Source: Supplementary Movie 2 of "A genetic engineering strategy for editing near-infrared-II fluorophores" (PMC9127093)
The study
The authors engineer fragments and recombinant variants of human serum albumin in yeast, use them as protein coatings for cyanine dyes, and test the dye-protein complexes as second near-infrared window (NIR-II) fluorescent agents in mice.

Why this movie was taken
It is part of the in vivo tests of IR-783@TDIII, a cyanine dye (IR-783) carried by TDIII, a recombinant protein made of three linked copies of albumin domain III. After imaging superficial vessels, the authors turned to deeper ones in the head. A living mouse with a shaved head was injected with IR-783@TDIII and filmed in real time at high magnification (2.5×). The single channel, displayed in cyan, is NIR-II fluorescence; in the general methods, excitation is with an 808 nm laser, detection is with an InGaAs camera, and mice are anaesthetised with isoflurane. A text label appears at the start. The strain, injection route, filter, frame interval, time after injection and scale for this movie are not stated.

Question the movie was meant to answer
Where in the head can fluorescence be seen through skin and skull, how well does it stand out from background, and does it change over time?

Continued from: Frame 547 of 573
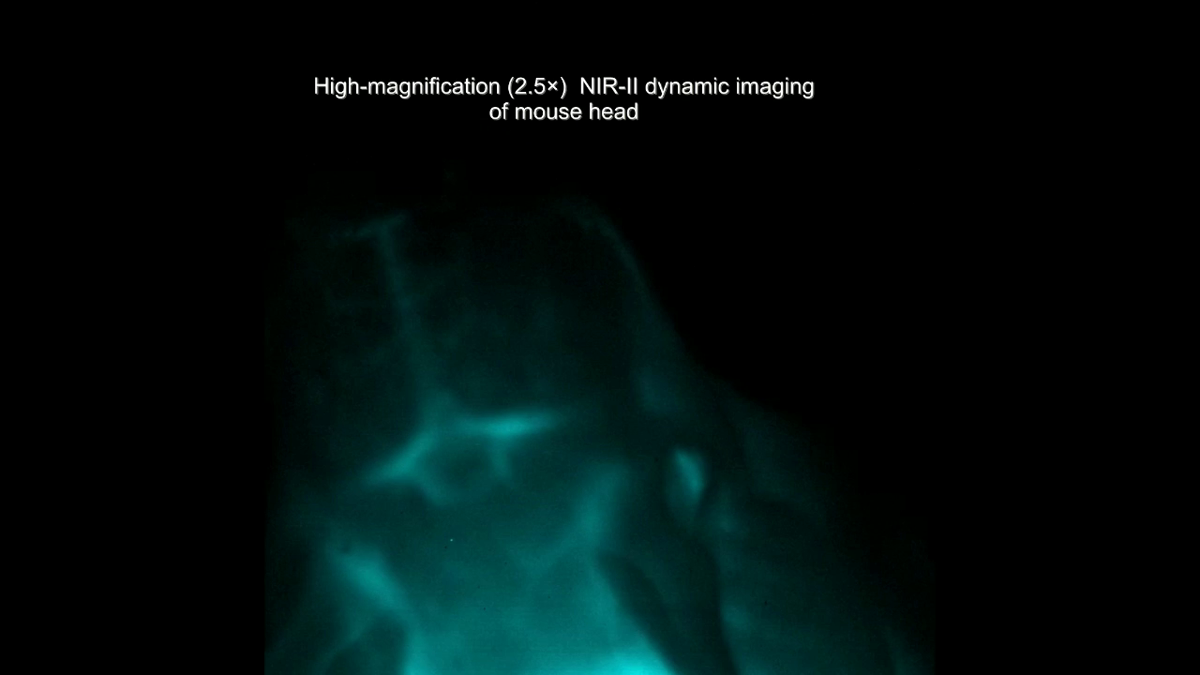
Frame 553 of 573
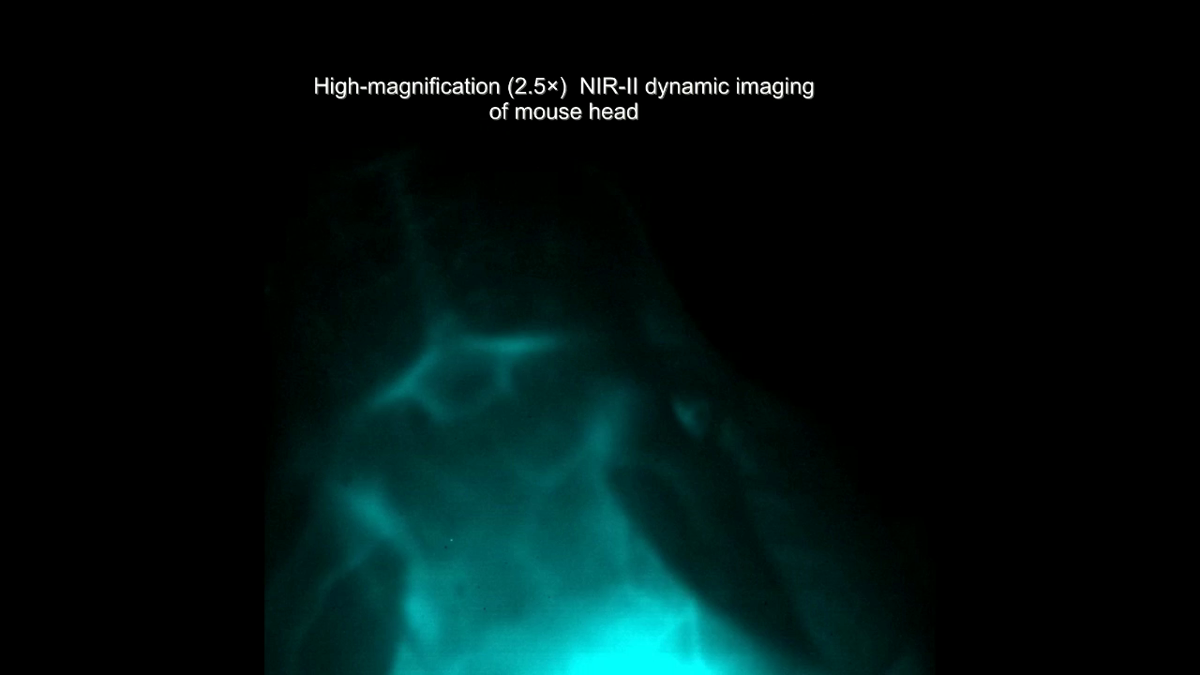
The mouse's head and neck are carried back toward the nose, undoing the tailward pull of the last note. They advance continuously, with the largest move late in the stretch. The confluence travels slightly farther than the ear bases, so the body moves largely as a unit with a little skin lagging over the skull. A push from the handler is likely, although no finger or tool is distinct here.

IR-783@TDIII shows no redistribution of its own. The sagittal sinus, rostral confluence and cheek contour dim again as they move outward, while the saturated shoulder and its superficial vein return, which repeats the position effect. The structure beside the ear shrinks, as a fold turning away would, rather than a vessel emptying.

The ring behind the confluence closes again, faintly at its rear edge, as the neck moves noseward. That supports its rear arch depending on neck posture. Neck branches also sharpen at the end, so much of the complex remains in vessels.

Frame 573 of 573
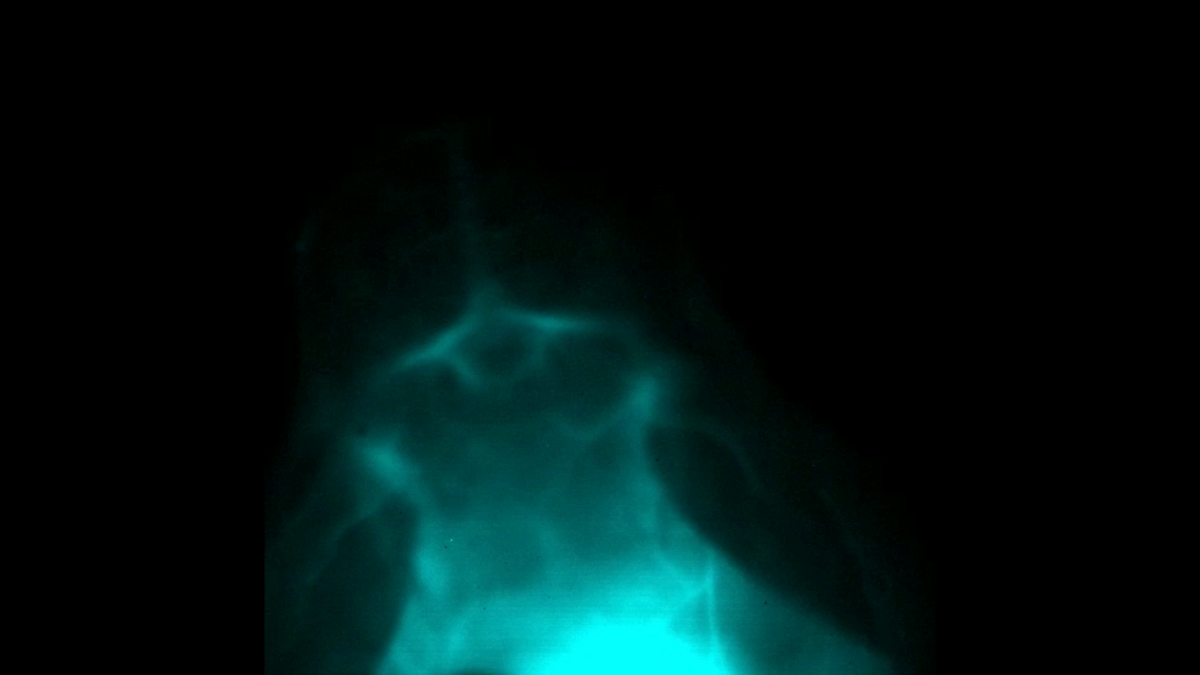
The mouse's body is carried farther toward the nose, and at the end the head swings sideways and turns, making the transverse sinuses more symmetrical. The noseward advance comes in small steps, while the largest sideways move is the last. The ear bases now gain on the confluence, so loose skin slides forward over the skull, reversing the earlier lag. A push from the handler remains likely; a dark edge intruding over the shoulder at the end could be the finger or tool.

IR-783@TDIII stays in its vessels: a superficial shoulder vein lengthens into view with its side branch, and a fine curved ear vessel becomes clearer. The structure beside the ear fades early, again fitting a fold turning away. The ring's rear edge weakens in the final turn despite noseward travel, so my link to neck position alone was too simple; head tilt matters too.

The movie ends with sinuses still distinct from dim brain and no visible sign of leakage, although movement now prevents reliable judgement of slow clearance.

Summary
IR-783@TDIII circulates in plasma and makes blood-filled channels fluoresce. Brain blood drains through bridging veins into the sagittal and transverse sinuses, while separate veins drain the ears, scalp and neck. At frame 1 the sinuses are already faintly labelled, so the first arrival is missed. The whole tree then brightens about fivefold without a moving front, which fits rising plasma concentration from continuing inflow, mixing or both. The sinuses peak near frame 210 and lose roughly a tenth by about 250, while ear and neck vessels keep gaining, probably because those tissues are perfused more slowly. Through about frame 339 the two are nearly balanced. The mouse breathes regularly, once every 12 frames or so, until larger shifts of head and neck begin near frame 320. The recording is probably cut or paused at frames 454–455. After that the movements are strong; a probable finger or tool edges in at 471, making handling the likeliest driver. Loose skin slides over the skull, and shoulder tissue becomes saturated (503, 573). These later brightness changes mostly follow posture and illumination, not redistribution of the complex.

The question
The movie answers this partly. Fluorescence is visible in the sagittal and transverse sinuses, rostral confluence, bridging veins, probable ear veins, and neck veins (best at frame 251). In displayed brightness, the transverse sinuses at their peak are about three and a half times the brain beside the midline and about twice the tissue just around them. Contrast with that near tissue slips from about 2.5 to 2 by frame 300 as haze grows, so brighter is not sharper. Bridging veins are weaker, and neck veins compete with a diffuse glow. Fluorescence rises to about frame 210 in the sinuses, then falls slightly; outer tissues rise until about 250–300. Counted in breaths, the sinus rise spans about 17; at the 40–90 breaths per minute used for mice under isoflurane (PMC10769950) that would be some 11–26 seconds, but the true rate is unknown. Later change is confounded by movement and possibly missing time, so clearance cannot be determined. Brain tissue rises and falls with the sinuses, so leakage into brain is not evident, though it cannot be excluded.

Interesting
First, brain tissue and bridging veins peak slightly before the sagittal sinus, and the transverse sinuses last (about frames 200–216), while ear and neck vessels still gain. This could reflect the drainage order of a passing dye crest and slower filling, or leakage, in skin and muscle; mice given indocyanine green also peak first in the cerebrum (PMC3485229). I am confident of the difference between brain and outer tissues, less of the small order within the brain or its cause. Timed, unsaturated recordings in a fixed head, with a non-leaking blood tracer, would test it.

Second, paired streaks behind the confluence (251) become an arch (391) and a ring (503), open again and partly close. They mostly follow the sinuses in position but hold their brightness as the sinuses fade, and change with tilt, so they could be a neck-muscle margin or cerebellar or skull-attached veins. I am unsure. Imaging before and after removing scalp and muscle, or micro-CT angiography, would decide.

Third, shoulder tissue between the neck veins becomes intensely bright once moved into view (503, 573). It could be blood-rich brown fat, which a related cyanine dye labels strongly between the shoulder blades (PMC9699178), or muscle, or simply strong illumination; confidence is low. Flat-field correction, dissection and ex vivo imaging, and cold or warm housing to change brown-fat perfusion would help.

